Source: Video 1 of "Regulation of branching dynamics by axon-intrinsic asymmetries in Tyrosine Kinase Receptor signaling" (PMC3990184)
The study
The authors ask how Drosophila neurons control the number of branches on their axons, and whether the epidermal growth factor receptor (EGFR) plays a part. They work in the developing fly brain and in primary neurons cultured from embryos.

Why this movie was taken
It is part of the examination of where EGFR is found in living neurons. Neurons from stage 11 embryos were grown in culture for 4 days. They express EGFR tagged with GFP at its C-terminal end (UAS-EGFR-GFP), driven in neurons by elav-Gal4; no other genetic change or drug is mentioned for this movie. The grey signal is EGFR-GFP fluorescence, brighter where there is more tagged receptor. The caption says axons are shown; the paper also studies their branches and filopodia (thin protrusions). Single panel, widefield microscope, 100x objective, one image every 4 s, 31 frames. No clock or scale bar; scale not given.

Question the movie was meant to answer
Where is tagged EGFR in the axon, its branches and filopodia, and does its distribution change over time?

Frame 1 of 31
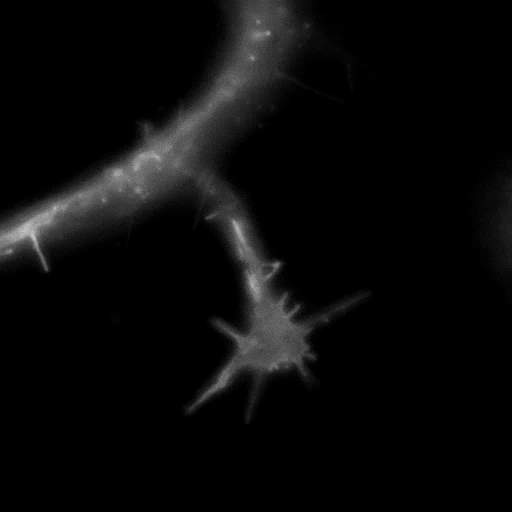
A living Drosophila neuron has extended a thick axon, or possibly several axons running together, with a side branch that ends in a spread growth cone bristling with filopodia. Filopodia are actin-based feelers that extend and retract within seconds to minutes. In other neurons, a filopodium matures into a branch only once a microtubule invades it and is stabilised there [PMC8899016], so a receptor that influences filopodia could help set branch number.

EGFR is a transmembrane receptor tyrosine kinase. Neurons generally send such receptors down the axon in vesicles, insert them in the plasma membrane and retrieve them by endocytosis. The two minutes recorded here test whether its distribution is fixed or shifting.

At this moment the tagged receptor occupies every compartment, but unevenly. It fills the growth cone fairly smoothly and extends along its filopodia, as expected for surface membrane. It is also bright in a long filopodium some way along the shaft from the branch, in a fainter, blurred one on the edge opposite the branch, and in streaks along the branch. Near the branch point, the shaft holds discrete spots and a curved structure, probably vesicles or endosomes and a larger membrane compartment or fold. Thickness and focus also affect widefield brightness, so shaft and filopodia cannot be compared directly. The receptor is overexpressed, and one frame cannot show whether it is moving or signalling.

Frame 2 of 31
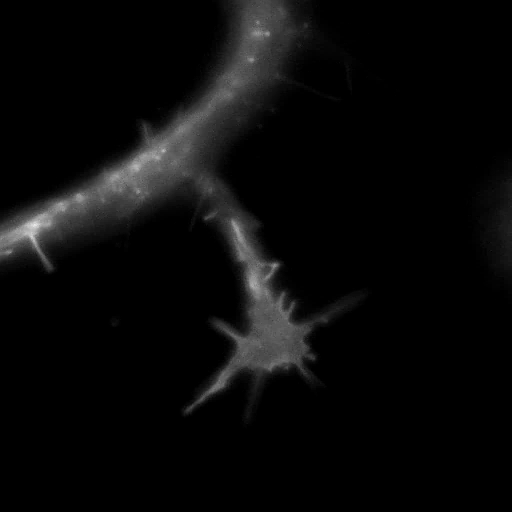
The neuron holds most of its receptor in place over this single 4 s interval, while some compartments in the shaft change shape. The curved structure near the branch point is still there, but it looks flatter and its end away from the branch swells into a bright blob; a new EGFR-GFP spot lies just beyond its other end, and another appears further along the shaft, away from the branch. A bending tubular endosome that gathers membrane at one end would look like this, as would a fold seen at a slightly different depth. The second reading is real, because the growth cone's longest side filopodium widens and dims between the two frames, a sign of a small focus shift. Spots cannot be matched across one interval, so no direction of travel can be given. A few, including a pair in the upper shaft, barely move.

The bright filopodium along the shaft swings slightly at its tip but keeps its length and its receptor, and small filopodia at the growth cone's neck shift a little. The streaks along the branch hold their place, which suggests a more stable structure than the shaft's spots.

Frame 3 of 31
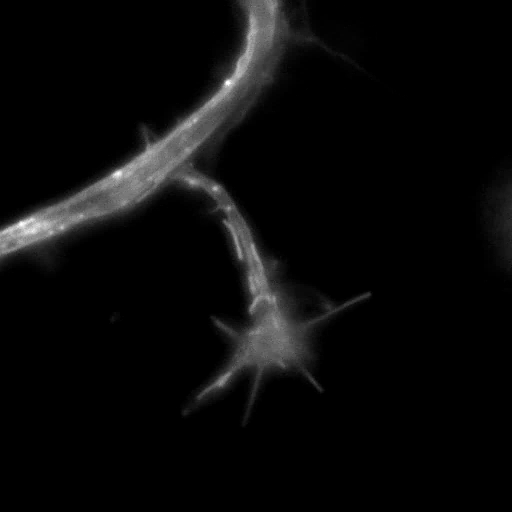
The neuron shows its shaft at a different depth here, so most of the apparent change is a focus shift rather than receptor moving. The shaft and branch are now sharp while the growth cone's body blurs, and a soft haze where the bright filopodium along the shaft stood suggests it left focus rather than retracted. The second shaft filopodium, on the edge opposite the branch, stays in view.

At this level, EGFR-GFP outlines both sides of the shaft and the branch, as expected for receptor in the plasma membrane seen edge-on. Lengthwise streaks within the shaft could be elongated membrane compartments or boundaries between bundled axons. Bright spots along the shaft and in the first part of the branch are probably vesicles or endosomes, placing likely receptor carriers in the branch as well. Several growth cone filopodia remain sharp and still carry receptor, so they probably project at different heights from the cone's body.

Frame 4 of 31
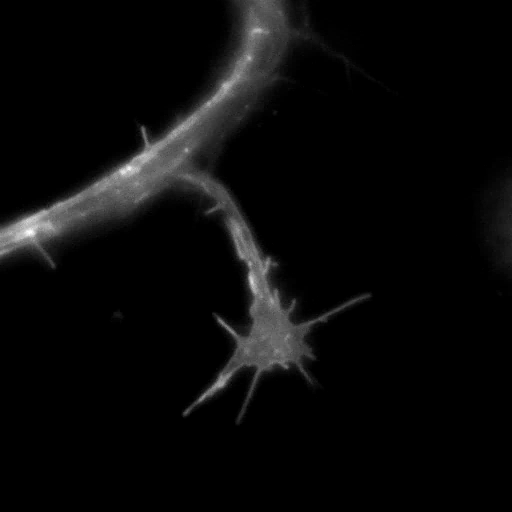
The neuron has kept its filopodia and the EGFR-GFP on them through the last few seconds. With the focal plane back nearer the growth cone, the far shaft filopodium, the one that had faded to haze, reappears at nearly the same base and length, supporting the reading that it had left focus rather than retracted. The other shaft filopodium, a short straight one on the edge opposite the branch, was faint and blurred before and is now crisp.

The growth cone's long filopodia hold nearly the same length, while the lowest one swings slightly sideways, as a flexible actin bundle would. Receptor lines most of them continuously, consistent with a membrane pool that persists as they move.

The spots in the first part of the branch are no longer visible, and the bright patch on the shaft near the straight filopodium has changed shape. Vesicle transport could do this, but so could the focus change, so neither establishes traffic or its direction.

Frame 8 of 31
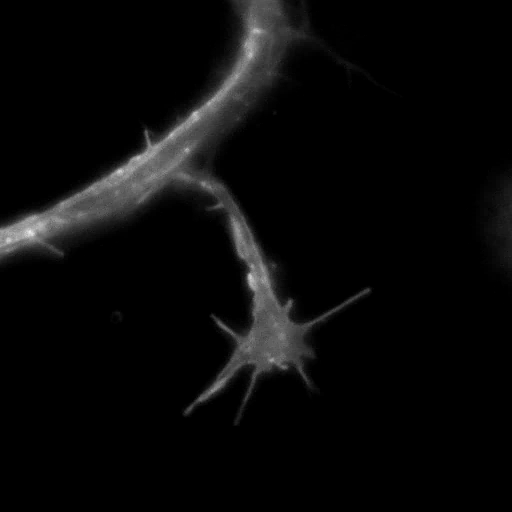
The neuron is reworking its smaller protrusions and internal receptor compartments while its long growth-cone filopodia stay nearly unchanged. The filopodium further along the shaft pivots steadily about its base toward the branch over these 16 s, keeping most of its length and its EGFR-GFP. Actin forces near the base or drift of a weakly attached tip could swing it. On the growth cone's neck, little side protrusions shrink to stubs or faint spots, probably by retraction, though some may have tilted out of focus.

Inside the shaft, one spot near the branch point stays fixed while a neighbouring bright patch condenses into a spot, shifts slightly away from the branch and dims. Near the pivoting filopodium, a curved compartment forms and then breaks into spots. With a fixed spot nearby as reference, these changes are harder to blame on focus alone and suggest endosomes remodelling. Spots reappear in the first part of the branch, but their route there cannot be traced.

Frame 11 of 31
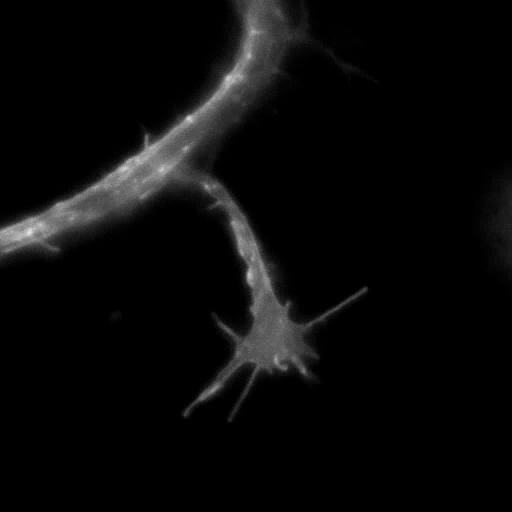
The neuron is remodelling its protrusions at different rates, with receptor staying on them as they change. The faint process off the upper shaft withdraws steadily: its stretch beyond a side twig roughly halves over 12 s while the twig stays put, which fits tip retraction better than swinging, though tilt out of focus remains possible. The growth cone's long filopodia mostly keep their length, and the lowest continues to swing at its tip.

At the cone's leading edge, a receptor-rich streak curls into a hook and a neighbouring filopodium becomes brighter and thicker. The hook is probably a buckled filopodium or membrane fold, but a tubular endosome could look the same.

In the shaft, a spot near the branch point again stays fixed while new bright spots appear beside the branch base and in the upper shaft. Vesicles may be arriving or clustering there, or rising into focus. Spots in the first part of the branch brighten but barely advance, so delivery into the branch remains unshown.

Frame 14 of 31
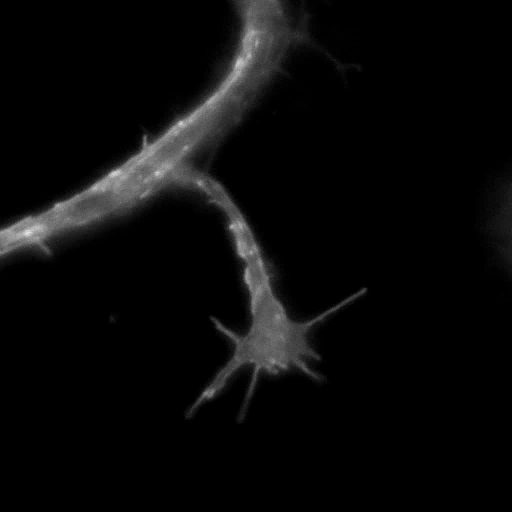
The neuron now gives its clearest sign so far of receptor traffic. An EGFR-GFP spot on the shaft's upper edge slides away from the upper shaft toward the straight filopodium over about 8 s, then pauses. Over the same seconds, a second spot higher on that edge moves the other way, deeper into the upper shaft, while spots at the branch point and in the upper shaft stay fixed. Opposite movements beside fixed spots rule out simple drift and fit motor-driven vesicles, though moving surface clusters are possible and the cell body's direction is unknown. Beyond the straight filopodium, a bright spot appears within 4 s, then fades. On the branch's edge a compact spot appears at the near end of a streak and creeps slightly toward the growth cone.

The faint process keeps withdrawing, its tip now barely past the side twig, which strengthens the retraction reading. The far shaft filopodium swings back away from the branch and looks about a sixth shorter, by retraction or tilt. On the growth cone, the hook gives way to short receptor-bearing stubs, while the long filopodia persist. In one of these, a receptor-rich streak compacts into a clump without moving to the tip.

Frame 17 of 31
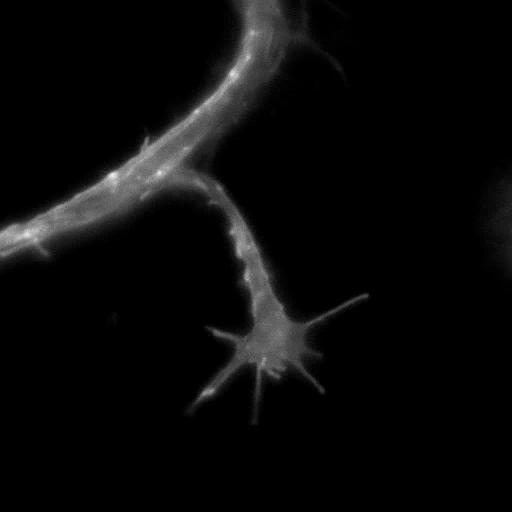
The neuron's receptor carriers seem to move both ways along the shaft. The spot that had slid toward the straight filopodium and paused is followed by spots progressively nearer the upper shaft for about 8 s, then by one slightly back. If this is one carrier, it reverses, as vesicles pulled by opposing motors often do. A second patch appears beside it midway, so two carriers could have been mixed up; the earlier run therefore shows mobility, not net delivery. The branch-point spot barely moves. Another on the shaft's edge past the straight filopodium flares, dims and flares again with an inward tail, suggesting endosome remodelling or a depth change. The spot on the branch's edge creeps a little further toward the growth cone and stops.

The faint process no longer extends beyond its side twig, completing the apparent retraction. On the growth cone, the lowest filopodium keeps swinging toward its neighbours, one beside it appears longer and straighter, and the leading-edge stubs become small fingers. A bright receptor patch forms in the cone's margin just behind the base of the lowest filopodium. All the filopodia carry receptor, and the older filopodial clump stays put.

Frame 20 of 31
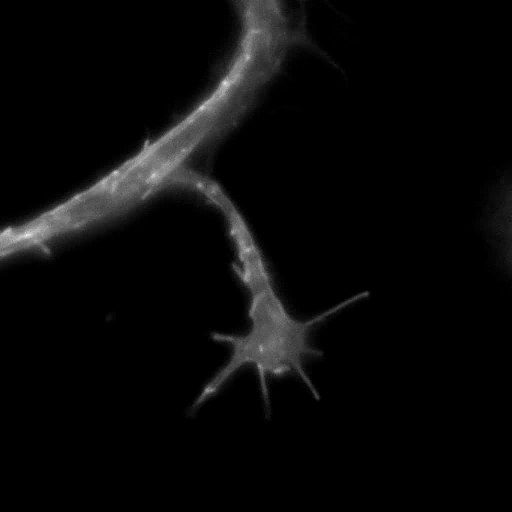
The neuron raises a new receptor-bearing filopodium on the branch, just above the growth cone. From a small bump, it pushes out sideways over about 8 s, blurred at first and so probably out of the focal plane, then swings back toward the branch base. EGFR-GFP is already on it as it grows, probably because actin pushes out receptor-containing plasma membrane. It is too early to say whether it will last or become a branch.

In the shaft, two bright spots on the same edge approach each other over 12 s: one slides down from the upper shaft while the next shifts slightly toward it. Opposite movements at once again argue against simple drift or focus and strengthen the case for bidirectional carriers. The brighter branch-base spot also creeps slightly, so it is not strictly fixed.

At the growth cone, the receptor patch behind the lowest filopodium splits in two, and one piece settles exactly at that filopodium's base. The leading-edge fingers collapse into a compact, receptor-rich fold. The shorter side filopodium, opposite the longest one, pivots about its base, while the older filopodial clump still does not advance.

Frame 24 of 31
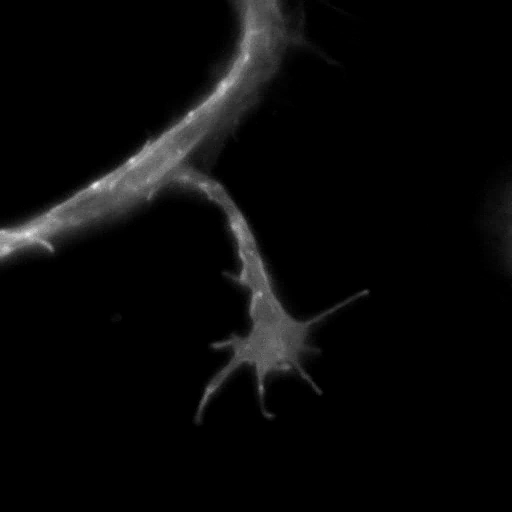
The neuron moves receptor into a filopodium. The EGFR-GFP patch waiting at the base of the growth cone's lowest filopodium smears into its shaft, then stands as a compact spot about two-fifths of the way to the tip, all within 8 s, and stalls there. Outward movement runs against the actin flow that normally drifts toward the cell body in filopodia, so a myosin-driven vesicle or a patch carried by membrane flow is possible; the one smeared frame leaves a little doubt that it is the same patch. The filopodium then hooks at its tip, perhaps buckling. The older clump in the neighbouring filopodium dims without advancing.

Along the shaft's edge, a spot in the upper shaft slides toward the straight filopodium and stalls, while from beyond that filopodium another advances toward its base over the last 8 s. A bright spot beside the second stays almost in place, so motor-driven vesicles remain the likeliest cause. On the branch's edge, the spot that had crept toward the growth cone now moves back toward the shaft. The brighter branch-base spot fades within 4 s.

The new branch filopodium survives but swings outward and dims. The straight shaft filopodium leans against the shaft, and the far one curves.

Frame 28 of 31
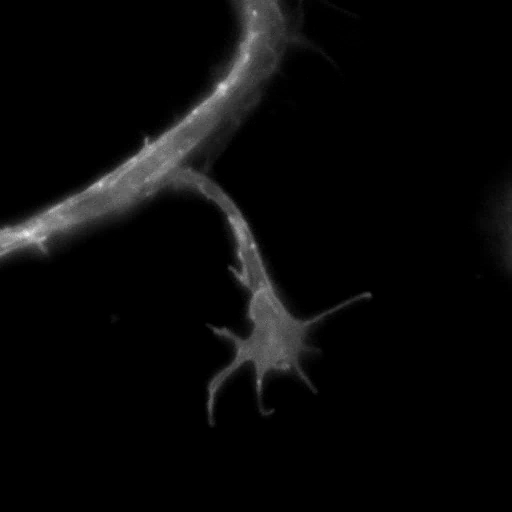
The neuron keeps reshaping its filopodia with receptor still on them. The far shaft filopodium uncurls within 4 s, then a short spur grows from near its base over the last 8 s, perhaps a second actin bundle pushing out membrane. The straight shaft filopodium stands up again, so its earlier shortening was probably a tilt rather than lasting retraction. The small protrusion beside the branch base fades, by retraction or loss of focus.

The new branch filopodium persists, brightens again and swings toward the branch base, but has not thickened into a branch. On the growth cone, the long filopodium beside the hooked one bends progressively, the shorter side filopodium sprouts a spur and then swings back upward, and the curved, receptor-lined ridge at the neck, probably a membrane fold, enlarges into a clear arc. The spot that entered the hooked filopodium stays there without advancing further.

In the shaft, the carrier advancing toward the straight filopodium smears and dims within 4 s, while its neighbour barely moves. On the branch, the edge spot keeps moving back toward the shaft. In the branch's first part, one spot is replaced within 4 s by another closer to the growth cone, either a hop or two spots, and then both are gone.

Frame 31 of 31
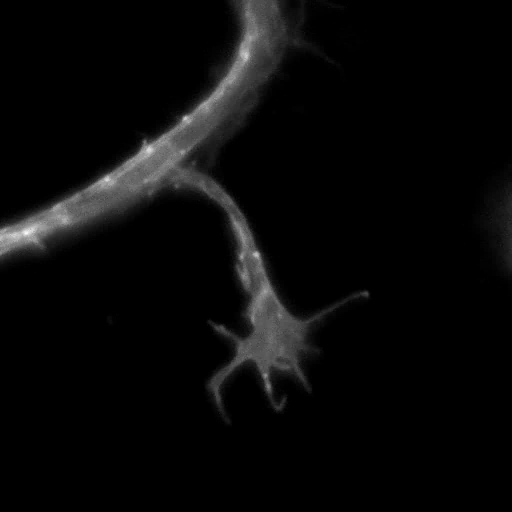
The neuron's receptor carriers keep moving both ways along the same edge of the shaft. A small spot hops from the upper shaft toward the straight filopodium within 4 s and then stops. Two spots beyond that filopodium later move the opposite way, one brightening at its base. Neither enters it.

In the branch, an edge spot close to the growth cone steps back slightly, then brightens and moves toward the cone over the last 8 s, the fastest run traced within the branch. In the hooked growth-cone filopodium, a second receptor spot appears nearer the base than the first, so more receptor may be entering, though its arrival is not seen.

The new branch filopodium folds against the branch, still without maturing. The far filopodium loses its spur and shortens further, by retraction or tilt. The growth cone's lower filopodia bend further. The fold at the leading edge gapes more widely around its dark centre; EGFR-GFP on it is no brighter than on the cone body, so it is probably a plain membrane ruffle, and nothing shows it closing to take up receptor.

Over two minutes, EGFR-GFP persists on the axon, branch and filopodia while its internal compartments keep rearranging. Receptor activity and any effect on branching remain untested here.

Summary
A cultured Drosophila neuron keeps EGFR-GFP along its axon shaft, side branch, growth cone and filopodia while membrane and internal compartments rearrange. Actin probably pushes out and bends the filopodia, and motors probably move receptor vesicles. Early changes (0–12 s) are partly focus shifts. From about 28 to 60 s, a faint process off the upper shaft withdraws to its side twig. At about 40–52 s, a receptor spot slides along one shaft edge and pauses while a second on that edge moves the other way; by 76 s two spots there approach each other, and opposite movements recur at about 80–92 s and near the end. At about 76–84 s, a receptor patch passes from the growth cone's margin into the lowest filopodium and stalls about two-fifths of the way along it.

At about 64–76 s the branch raises a receptor-bearing filopodium. It swings and finally folds against the branch without maturing. The far shaft filopodium shortens by about a third at 32–48 s, holds, and is a stub by 120 s, through retraction or tilt. Most long growth-cone filopodia persist, but the lower ones bend sharply late on.

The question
The movie answers the question partly. It shows tagged EGFR throughout the axon, branch, growth cone and filopodia, from frame 1 to frame 31; frame 4 shows the filopodia especially clearly. Receptor is continuous along most protrusions and brighter in spots, streaks and clumps. Its distribution does change locally: spots move along the shaft (frames 11–24 and 28–31), a spot on the branch's edge creeps toward the growth cone and back (frames 12–27), another branch spot moves toward the cone (frames 29–31), a patch enters a filopodium (frames 20–22), and a new branch filopodium already carries receptor (frame 20). No compartment visibly gains or loses its receptor overall; shaft, branch and cone all dim by about 4–11%, as bleaching would cause.

Focus shifts and widefield blur prevent comparing amounts. Vesicles cannot be separated from surface clusters, only one entry into a filopodium is seen, no receptor is seen travelling to a tip, and overexpressed receptor may not match native EGFR. Activity is not reported.

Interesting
1. Receptor spots move both ways along one shaft edge, possibly because opposing motors act on endosomes. Confidence is good for opposite movements, since nearby spots stay still, but low for motors, since identities can swap between frames. Faster confocal imaging with Rab5 or Rab7 markers, kymographs and kinesin or dynein knockdown would test this.

2. A receptor patch gathers at the base of the lowest growth-cone filopodium for about 8 s, then enters it, against the direction actin normally flows in filopodia. A myosin-driven vesicle or membrane flow could carry it. Confidence in the entry is moderate, because the patch is smeared in one frame; the cause is a guess. Imaging a vesicle marker with EGFR at higher speed, and reducing filopodial myosins, would test it.

3. The lower growth-cone filopodia bend or hook after about 90 s, while the longest side filopodium stays straight. Loss of tip adhesion, compression by retrograde actin flow, or twist building up in the actin core, which buckles filopodia in several other cell types [PMC8960877], could explain it. A companion movie of the same genotype also shows a filopodium kinking, so this is probably ordinary behaviour. Bending is clear at 120 s; the cause is a guess. Imaging actin and an adhesion marker together would test it.

